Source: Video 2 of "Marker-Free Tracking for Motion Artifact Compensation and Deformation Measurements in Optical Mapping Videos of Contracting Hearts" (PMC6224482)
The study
The authors film isolated, perfused rabbit hearts that beat freely, without a drug to stop contraction, and test a computer method that tracks tissue motion in the video and warps each frame to match a reference frame.

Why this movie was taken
It shows the left ventricular surface of one heart, hung from the aorta with the apex toward the bottom, apparently the recording paced by an electrode on the inner wall near the apex. The voltage-sensitive dye Di-4-ANEPPS dims on depolarization. Each pixel is normalized over time (for the matching figure, in a sliding window): dark means depolarized, bright means not depolarized. The first frame is labelled "Raw" (no tracking) and the last "Motion-Stabilized" (after tracking and warping), so the two versions seem to play one after the other; where they switch is not stated. One camera, 128 x 128 pixels, recorded at 500 frames per second; the movie's playback timing is not stated. No scale bar; the setup's field of view is about 2 x 2 cm.

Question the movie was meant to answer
How does the voltage signal change over the contracting ventricular surface, and how do the raw and motion-stabilized versions compare?

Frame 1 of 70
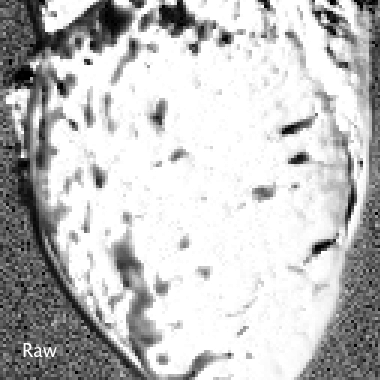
The left ventricle is at rest between beats: nearly all of its surface is bright, so Di-4-ANEPPS reports that most of the myocytes in view are repolarized and excitable. This is a perfused rabbit heart hung from the aorta, with its base above and its apex toward the bottom. Its myocytes are joined by gap junctions, so a stimulus, here apparently given on the inner wall near the apex, should start a wave of depolarization that crosses the wall and spreads over the epicardium. In each cell, sodium channels drive the upstroke, then L-type calcium entry sustains the plateau and triggers calcium release from the sarcoplasmic reticulum, so contraction follows the voltage change by some milliseconds.

No uncoupling drug is used, so shortening can carry vessels, fat and unevenly stained tissue across fixed pixels and mimic voltage changes. The dark flecks, streaks and the patchy band toward the apex are probably such mismatches in this raw version: they are small, sharp-edged and scattered, whereas a propagating wave should form a continuous dark region. The grainy surround contains no tissue; normalization has amplified its noise. The experiment asks how much of the signal is electrical once motion is removed.

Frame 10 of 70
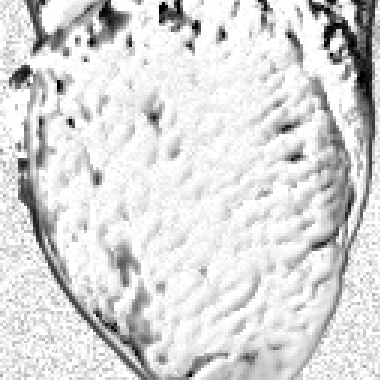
The ventricular wall is moving slowly and steadily, while most of its epicardial myocytes still appear to be at resting potential. The texture has shifted at a similar pace since the first frames, with no sudden onset. Fine oblique ridges emerge first along one side of the ventricle, then extend across the middle and toward the apex, while the surface between them stays bright. Their gradual appearance and fine repeated pattern fit stained tissue texture sliding across fixed pixels, probably aligned with the epicardial fibres; depolarization would darken a continuous area. Several of the earlier dark flecks fade as the ridges appear, which supports reading them as motion mismatches.

Because this motion precedes any broad darkening, it is probably late relaxation, passive filling or a pull from tissue out of view, rather than shortening of the cells shown.

At the apex, a faint grey patch has just appeared. It could be the paced wave beginning to break through from the inner wall, but it is too small and too mixed with motion to be sure.

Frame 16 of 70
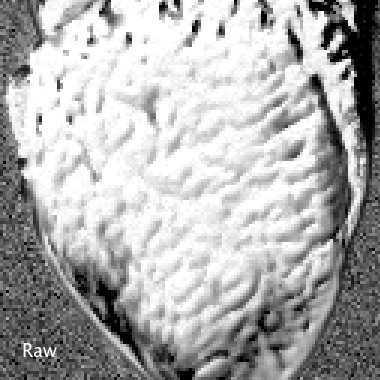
Depolarization is now taking hold in the apical epicardium. Along one flank near the apex, Di-4-ANEPPS darkens in a patch that widens steadily, its edge climbing a few millimetres toward the base. A second, mottled dark area grows on the opposite side of the apex, where the faint patch appeared earlier, which strengthens the reading of that patch as early activation. Steady growth into adjoining tissue fits current passing through gap junctions and opening sodium channels in the next myocytes. The two sites may be separate breakthroughs from inner-wall pacing, or parts of one front with the tissue between masked by motion.

The middle and basal myocytes remain mostly bright, so they are probably still at rest. Across them the oblique ridges deepen, showing that tissue displacement is increasing ahead of the front. Deeper muscle activated earlier may already be pulling on this surface, so the passive motion suggested before is no longer clearly favoured. Motion probably also sharpens the blackest, branching parts of the patch.

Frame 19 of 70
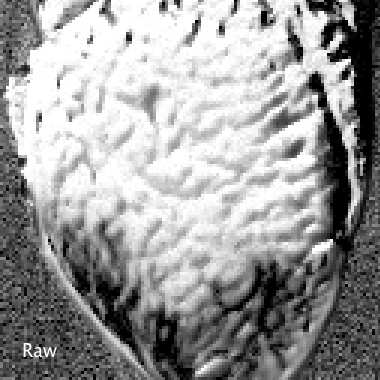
Depolarization is sweeping up from the apex as a joined front. The two apical dark areas have widened toward each other, and the muscle between them has turned grey, so most apical epicardium in view is now probably activated. This favours one broad wave, or two breakthroughs that have merged, over isolated motion patches. The flanks lead and the middle lags, leaving a tongue of still-bright, probably resting myocytes between them. The edge advanced roughly 1.5 to 3 mm; if each movie frame is one 2 ms camera frame, that is a few tenths of a metre per second, plausible for gap-junction conduction in ventricle.

A separate strip along the lateral margin darkened from grey to black along most of its length almost at once. A wave arriving from deeper muscle or around the side could do this, but its sharp outer border also fits edge motion.

The mid-wall ridges stay in place but gain contrast, so the still-resting muscle there is probably being displaced further. This slow, local deepening does not resemble the steady darkening at the front, so the spread itself is mainly electrical. Clear shortening is not yet visible.

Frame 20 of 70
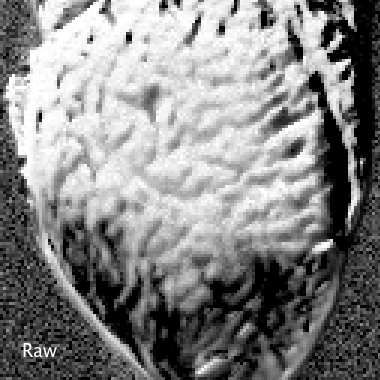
The apical epicardium is depolarizing further, and the wave is now closing in on the tongue of late muscle between its two leading flanks. Within this single frame, Di-4-ANEPPS darkens from grey to near black across both flanks, and the tongue dims and narrows as dark areas extend into it from either side. Much of the change is deepening in place: the texture keeps its position while its brightness falls, which supports a voltage change over tissue sliding. A single myocyte's sodium upstroke takes about a millisecond or two, but each pixel pools light from many cells through some depth of wall, so the optical upstroke is slower and the front looks broad and graded.

The resting mid-wall and basal muscle dims slightly as well, far ahead of the front. This is not activation: the tissue-free surround dims with it, and resting tissue also dipped in frames 10 and 15, so a regular illumination ripple, altered by normalization, is the likely cause. The dip adds a little to the darkening at the apex, but the tongue loses several times more signal than resting muscle does, so most of its change is electrical. The basal myocytes are probably still at rest.

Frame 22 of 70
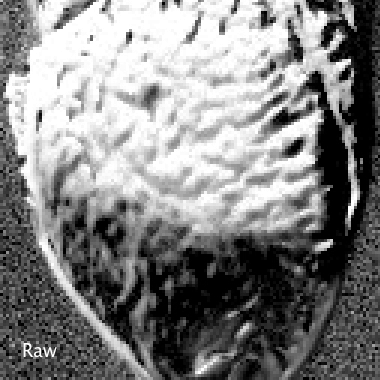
The wave has engulfed the late tongue of apical muscle, so one nearly continuous front now crosses the ventricle. Di-4-ANEPPS darkens inward from the tongue's sides and base-facing end, leaving only a few bright slivers. Resting myocytes there probably received current from several activated neighbours, and deeper layers may have contributed, so a concave front fills in quickly and straightens. Muscle behind it stays dark, as expected while sodium channels are inactivated and calcium current holds the plateau, so the merged wave can only continue into resting tissue toward the base.

The outer flanks advanced only about 1 mm, roughly 0.25 to 0.3 m/s if each frame is 2 ms. The bright streaks that persist near the apex are probably motion mismatches.

Most of the resting mid-wall and base is bright again at once, as expected after a brief illumination dip and not after activation. The mid-wall ridges keep their positions but deepen, so the resting wall is probably still being displaced, perhaps pulled by muscle activated earlier, while the advance of the dark front remains electrical.

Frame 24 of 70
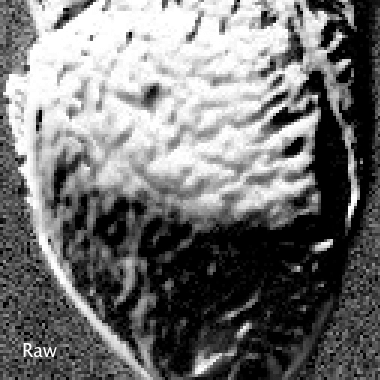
The depolarization wave is continuing toward the base as a fairly straight front, while the muscle just behind it completes its upstroke. The grey border zone turns almost uniformly black, and the edge gains about 1 to 1.5 mm across the middle and the strip-side flank, or roughly 0.25 to 0.35 m/s if each frame is 2 ms. If the oblique ridges do follow the epicardial fibres, the wave is travelling largely across them. Rabbit left ventricle elsewhere conducts at about 0.37 m/s across fibres and 0.67 m/s along them [PMC11522836], because gap junctions cluster at the cell ends, so this modest speed makes sense.

The opposite flank mostly darkens in place and stays mottled. A patch ahead of it also deepens, perhaps from early activation there, though motion could contribute. Grey muscle along the apical margin darkens too, so activation there probably came later or lies at an oblique edge.

Bright apical streaks persist unmoved, supporting their reading as motion mismatches. The mid-wall ridges go on deepening in place, which suggests growing displacement of resting muscle, but clear local shortening has not yet followed the voltage change.

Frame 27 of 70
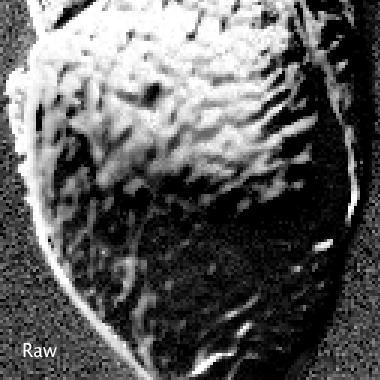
The depolarization wave keeps climbing toward the base, recruiting another 2 to 2.5 mm of mid-wall muscle across the middle, or roughly 0.35 to 0.4 m/s if each frame is 2 ms. Its front has turned ragged: dark fingers run between the oblique ridges and leave bright islands behind. Local conduction delays could do this, but texture mismatch superimposed on one smooth wave is more likely, because the islands follow the existing ridges.

On the mottled flank, the patch ahead of the front deepens and becomes nearly continuous with it, strengthening the case for early activation there. Beside the lateral strip, darkness cuts into the ends of the bright ridges, so current may also be entering from that side, or the margin may be starting to move.

Well behind the front, the blackest muscle lifts to dark grey. It does so in one step, at frame 26, straight after another brief whole-field dip, and muscle activated at different times lifts by about the same amount. Early partial repolarization should instead follow each cell's own upstroke by a fixed delay, so this step is probably the normalization responding to the dip, and the myocytes are probably in plateau. Basal myocytes still appear largely at rest.

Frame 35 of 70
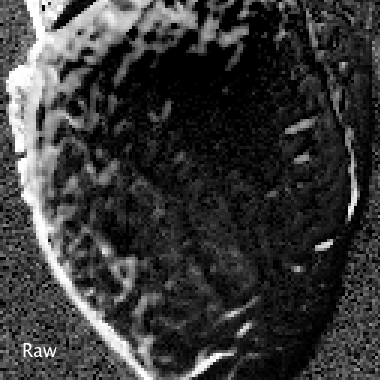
The depolarization wave has now crossed nearly the whole visible ventricle, leaving only part of the basal muscle incompletely activated. Its middle advanced about 7 mm, or roughly 0.4 m/s if each frame is 2 ms. That is at least as fast as before, perhaps because activation converged from more than one side: muscle beside the lateral strip led toward the base. Deeper muscle activating the epicardium almost together would also raise the apparent surface speed.

An isolated dark spot ahead of the front was absorbed by the wave. It had been darkening slowly since about frame 10, in step with the deepening ridges, whereas muscle at the front goes from bright to black in about five frames. The spot is therefore probably a moving texture feature and not a breakthrough from deeper muscle.

The basal muscle now dims, with dark gaps opening between bright patches, so the front is probably arriving there. Most mid-wall ridges darken with it, while a few bright slivers stay fixed, as mismatches would.

Mid-wall, strip and apical muscle all lift from black to dark grey together at frame 31, again directly after a brief dip and whatever their activation time. This shared step points to normalization, not to early repolarization. Most activated myocytes probably remain in plateau, and no clear large-scale shortening is visible yet.

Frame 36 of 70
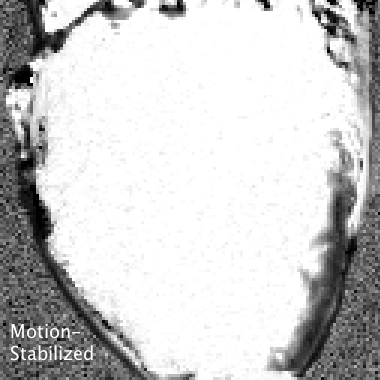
The left ventricle is shown at rest again, because the movie has switched to its motion-stabilized version and restarts the same beat: the noise in the tissue-free surround repeats that of the raw clip's opening. The jump from almost wholly dark to bright in one frame is therefore not repolarization, which in rabbit ventricle takes well over 100 ms. Di-4-ANEPPS now reports nearly all the myocytes in view, from apex to base, as repolarized and excitable.

With the tissue tracked, each pixel follows the same patch of muscle, and the flecks, streaks and patchy apical band of the raw resting frame are almost gone. This strongly supports reading them as motion mismatches, since real differences in membrane voltage should survive warping.

Dark areas remain along the outer margins, the base and especially the apical part of one flank. There the wall curves away and tissue can rotate out of view, so tracking probably fails; early activation in that flank is possible, and spread into adjoining muscle would support it.

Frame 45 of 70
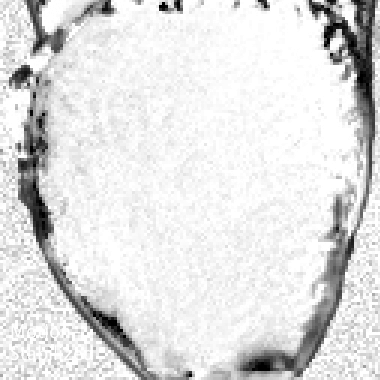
Depolarization is starting in the apical epicardium at two separate sites, while the myocytes from mid-wall to base remain at rest. Beside the apical margin on one flank, a thin dark line thickens into a wedge with a soft grey halo. Across the apex, a second patch appears later and darkens quickly to a black core about 2 mm wide. These sites broadly match the two early areas of the raw beat, and both persist after stabilization. That favours real activation, probably inner-wall excitation breaking through where the wall is thin or the path short, though edge-tracking error could still contribute at the wedge.

The mid-wall shows almost none of the oblique ridges present at the corresponding raw stage, confirming that they were mainly motion. The dark band on the opposite flank fades and narrows instead of spreading, so the early activation I allowed there is now unlikely. The tissue-free surround brightens abruptly, so overall brightness shifts are not voltage; the apical patch darkens against that trend.

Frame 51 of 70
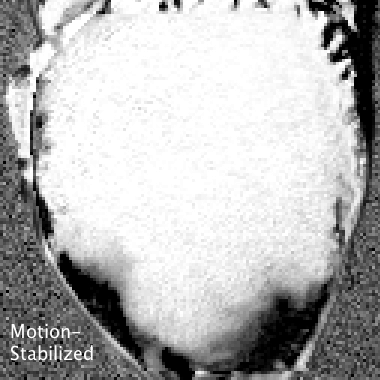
Both apical activation sites are growing into waves, and the resting muscle between them remains as a bright tongue. The wedge on one flank climbs about 2 to 3 mm along its margin and widens inward, while the second patch spreads about 3 mm toward the base and out to the opposite margin. That is roughly 0.25 m/s if each frame is 2 ms, close to the raw estimate. Their persistent separation favours two breakthroughs over one front split by motion, and a smaller dark area between them at the apical edge may be a third or a link.

Both fronts advance steadily while the surround flickers, as conduction through gap junctions would. Their smooth grey borders lack the raw beat's black branches and ridges, supporting motion as the source of those. The broader shading on the second patch's tongue side probably reflects activation rising obliquely through the wall, blurred by light scattering. Mid-wall and basal myocytes remain at rest.

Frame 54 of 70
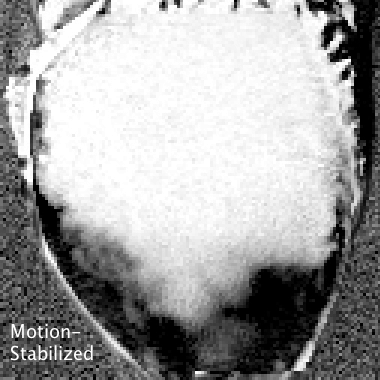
The two apical waves are merging. The small dark area between them at the apical edge has grown, joined the flank wedge and now touches the second patch, so it acts as a bridge, though whether it began as its own breakthrough is still unclear. The resting tongue is now a V closing from its tip, which retreats about 2 mm toward the base. The second patch's front climbs about 1 mm near the margin and up to about 2.5 mm along the edge facing the tongue, or roughly 0.2 to 0.4 m/s if each frame is 2 ms. Growth is therefore fastest along the inner edge of the V, where resting myocytes probably receive current from both sides and so reach threshold sooner. The raw beat showed the same tongue, so it is a real activation pattern.

Inside the wedge, the blackest muscle has lifted slightly to mottled dark grey. It lies beside the curving margin, so residual motion is a likely cause; early partial repolarization is possible but less likely, because in rabbit ventricle the transient outward current takes seconds to recover [PMC5350179] and is probably small at a paced rate. No lateral strip darkens all at once this time, so the raw strip was probably edge motion. The mid-wall and base remain at rest.

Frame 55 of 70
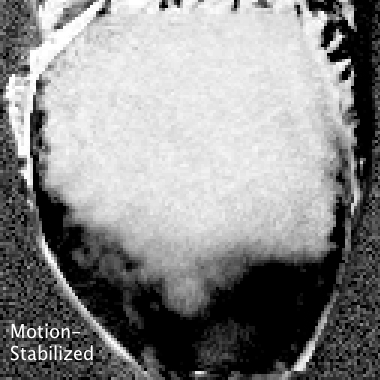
The two apical waves have now joined into one depolarized region, and the late muscle between them is reduced to a blunt stub about 2 mm wide. Di-4-ANEPPS turns nearly uniformly black through the second patch and the bridge. The outer edges gain only about 0.7 mm or less, so most of this change is upstrokes completing in muscle already reached. The stub greys from its tip and both sides, as expected if its myocytes draw current from activated neighbours on each flank.

Part of the darkening is not voltage: resting mid-wall and basal muscle dim together, far ahead of any front, exactly as they did at this stage of the raw beat. Because the dip survives stabilization and has come at every fifth frame, it probably comes from illumination, reshaped by normalization, and not from motion.

The grey lift inside the flank wedge also darkens again. That re-darkening is no larger than the dip in resting muscle, so it says nothing about the membrane voltage there. Muscle by the apical margin remains slightly grey, probably still activating.

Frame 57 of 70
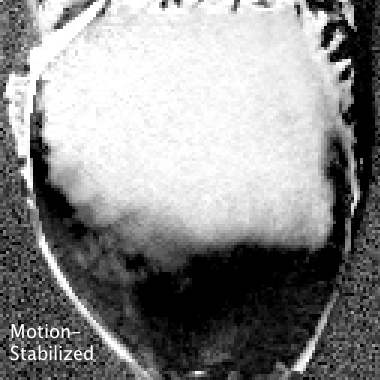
The last late apical muscle has depolarized, so the two waves now share one nearly straight front across the ventricle. The stub dims and narrows from its sides, then fills in, leaving only a faint grey speck. Its edge retreats about 2.5 mm, while the front beside it gains about 1 mm, or roughly 0.25 m/s if each frame is 2 ms. Current converging from both sides probably explains the difference, as in the raw beat.

Resting mid-wall and basal muscle brightens again at once, confirming that the earlier dip was not voltage. In the same frame, 56, both the wedge and the older part of the second patch step from black to dark grey by about as much as resting muscle brightens, and the older patch then stops lifting. A notch after the upstroke would reach muscle in its order of activation, so this shared step is probably the end of the dip acting through normalization. Newly activated muscle stays black because it is still completing its upstroke.

The margin beside the second patch darkens toward the base, possibly from activation around the side or from edge-tracking error.

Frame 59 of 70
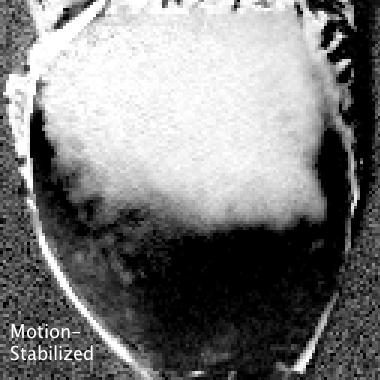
The depolarization wave is moving steadily from apex toward base, recruiting muscle along both margins as well as across the middle. Its central edge gains about 1 to 1.3 mm, or roughly 0.25 to 0.33 m/s if each frame is 2 ms, so conduction stays modest. Beside the second patch, the marginal dark area turns solid black and widens inward by about 0.7 mm with a soft grey halo. Such spread into adjoining muscle favours real activation arriving around the side over edge-tracking error alone. The resting corner between it and the main front retreats faster, about 1.5 mm, probably because current reaches it from both directions.

On the wedge side the front is wider and more graded, perhaps because activation rises obliquely through the wall there; its mottling may be residual texture mismatch.

The second patch's older muscle hardly changes, as expected of cells holding their plateau, while the wedge lifts slightly further. Because that slow lift is strongest beside the curving margin, residual motion is its likeliest cause. The basal myocytes are still largely at rest.

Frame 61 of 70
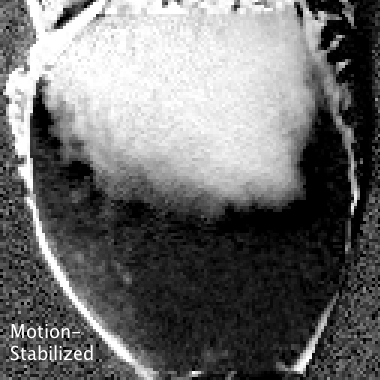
The depolarization wave is closing in on the resting basal muscle from three sides. Its central edge gains about 1.2 to 1.4 mm, or 0.3 to 0.35 m/s if each frame is 2 ms. Muscle along both margins leads: the area beside the second patch widens inward by about 0.8 mm and reaches toward the base, and the wedge-side margin climbs about 1.3 mm. The resting corner between main and marginal fronts retreats fastest, about 1.7 mm, as expected where myocytes draw current from two directions. Continued growth on both sides further supports real activation around the margins.

Behind the front, muscle first darkens along with a general dip that also dims resting tissue, then lifts to dark grey, leaving a black band about 1 mm wide in the newest muscle. The lift comes in a single frame, straight after the dip, and is much the same in muscle that activated about 15 ms apart, just as after the previous dip. Normalization therefore explains it better than an early notch, which should trail each upstroke by a fixed delay. Most activated myocytes are probably in plateau.

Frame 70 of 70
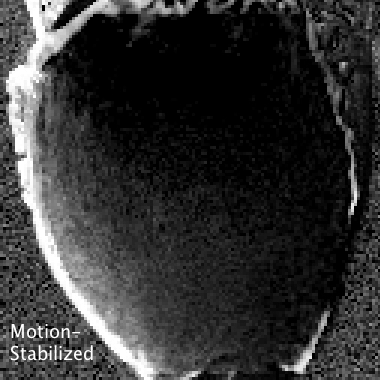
The depolarization wave has completed its sweep, and almost all visible ventricle is now depolarized. The resting pocket shrank from three sides, its tip retreating at about 0.35 m/s and then 0.6 m/s if each frame is 2 ms. The last 3 to 4 mm at the base dimmed to grey and went black nearly together. That is too fast for one front crossing the surface at its earlier speed, so these myocytes probably received current from converging fronts and perhaps from deeper muscle. From first apical breakthrough, activation took about 50 ms on that timing.

Earlier-activated muscle is dark grey while the base is blackest, but this need not mean early repolarization. Across the middle, activated muscle lifted in one step at frame 66, after another brief dip, and then stayed level, as plateau cells would; basal muscle finished activating after that step and so stays black. Only the wedge flank keeps brightening gradually, most strongly toward its curved margin. Edge motion is the likeliest cause, since the opposite flank activated early too and stays dark. Most myocytes are probably in plateau.

Counting from each restart, this matches the raw beat's last frame, so the basal bright patches I called incompletely activated were probably largely motion mismatches. Stabilization preserved the wave while removing most ridges and slivers; the clip ends before repolarization.

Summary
The paced rabbit ventricle conducts one wave of depolarization across its surface, and the movie shows the same beat twice: raw (frames 1 to 35), then motion-stabilized (36 to 70). The noise in the tissue-free surround repeats frame for frame, which confirms this. In the cells, sodium current drives the upstroke, gap junctions pass current to resting neighbours, and calcium current sustains the plateau and triggers contraction. Di-4-ANEPPS reports resting muscle at frames 1 and 36. Epicardial activation appears near the apex by about frames 10 to 16 raw and 45 stabilized, at two sites. The waves merge around a late tongue (19 to 22; 54 to 57), then climb baseward as one front at about 0.25 to 0.4 m/s, if each frame is 2 ms. This is close to the 0.37 m/s measured across fibres in rabbit left ventricle [PMC11522836]. Both margins lead from frame 59, and the basal muscle activates last, almost together, by frame 70. On that timing, surface activation takes about 50 ms. Most myocytes are then probably in plateau; the movie shows neither full repolarization nor clear large-scale shortening.

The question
The movie answers this clearly for depolarization and partly overall. Voltage changes as an apex-to-base wave, and both versions show the same sequence. In raw frame 20, oblique ridges, black branches and bright slivers break up the wave. At the matching stage, frame 55, resting muscle is nearly uniform and the front smooth, so those features were mainly motion. Resting frames 1 and 36 show the same improvement. Stabilization does not remove whole-field dimming or all edge artifacts. Resting tissue dips every fifth frame (clearest at 20, 25, 30 and 55, 60, 65), probably from the illumination. Activated muscle lifts from black to dark grey in one step straight after these later dips, whatever its activation time, so this grey is probably normalization and not early repolarization. The extra gradual brightening along one flank in frame 70 is probably edge motion. Repolarization, when motion is usually largest, is not shown.

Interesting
Two separate apical sites activate first (frames 45 to 51). One inner-wall stimulus may reach the surface by two paths, perhaps through Purkinje fibres or thinner wall. That there are two sites is fairly certain; the cause is not. Moving the electrode, mapping through the wall with needle electrodes, or ablating the subendocardial Purkinje network would test it.

The last 3 to 4 mm of basal muscle depolarizes almost together (frames 66 to 70), at an apparent speed well above that of the earlier front. Fronts may converge there, or deeper muscle may activate it from below. I am moderately confident that it is not one surface front. Panoramic mapping with transmural electrodes could separate these.

Mid-wall texture is already shifting in the first raw frames, before any epicardial depolarization, and the shift grows while the apex activates (about frames 11 to 24); stabilization largely removes it. The early drift may be filling or late relaxation, and the later growth may be activated muscle pulling on resting epicardium. The motion is fairly certain, its cause a guess. Tracking strain against stimulus time and ventricular pressure, with and without blebbistatin, would help.

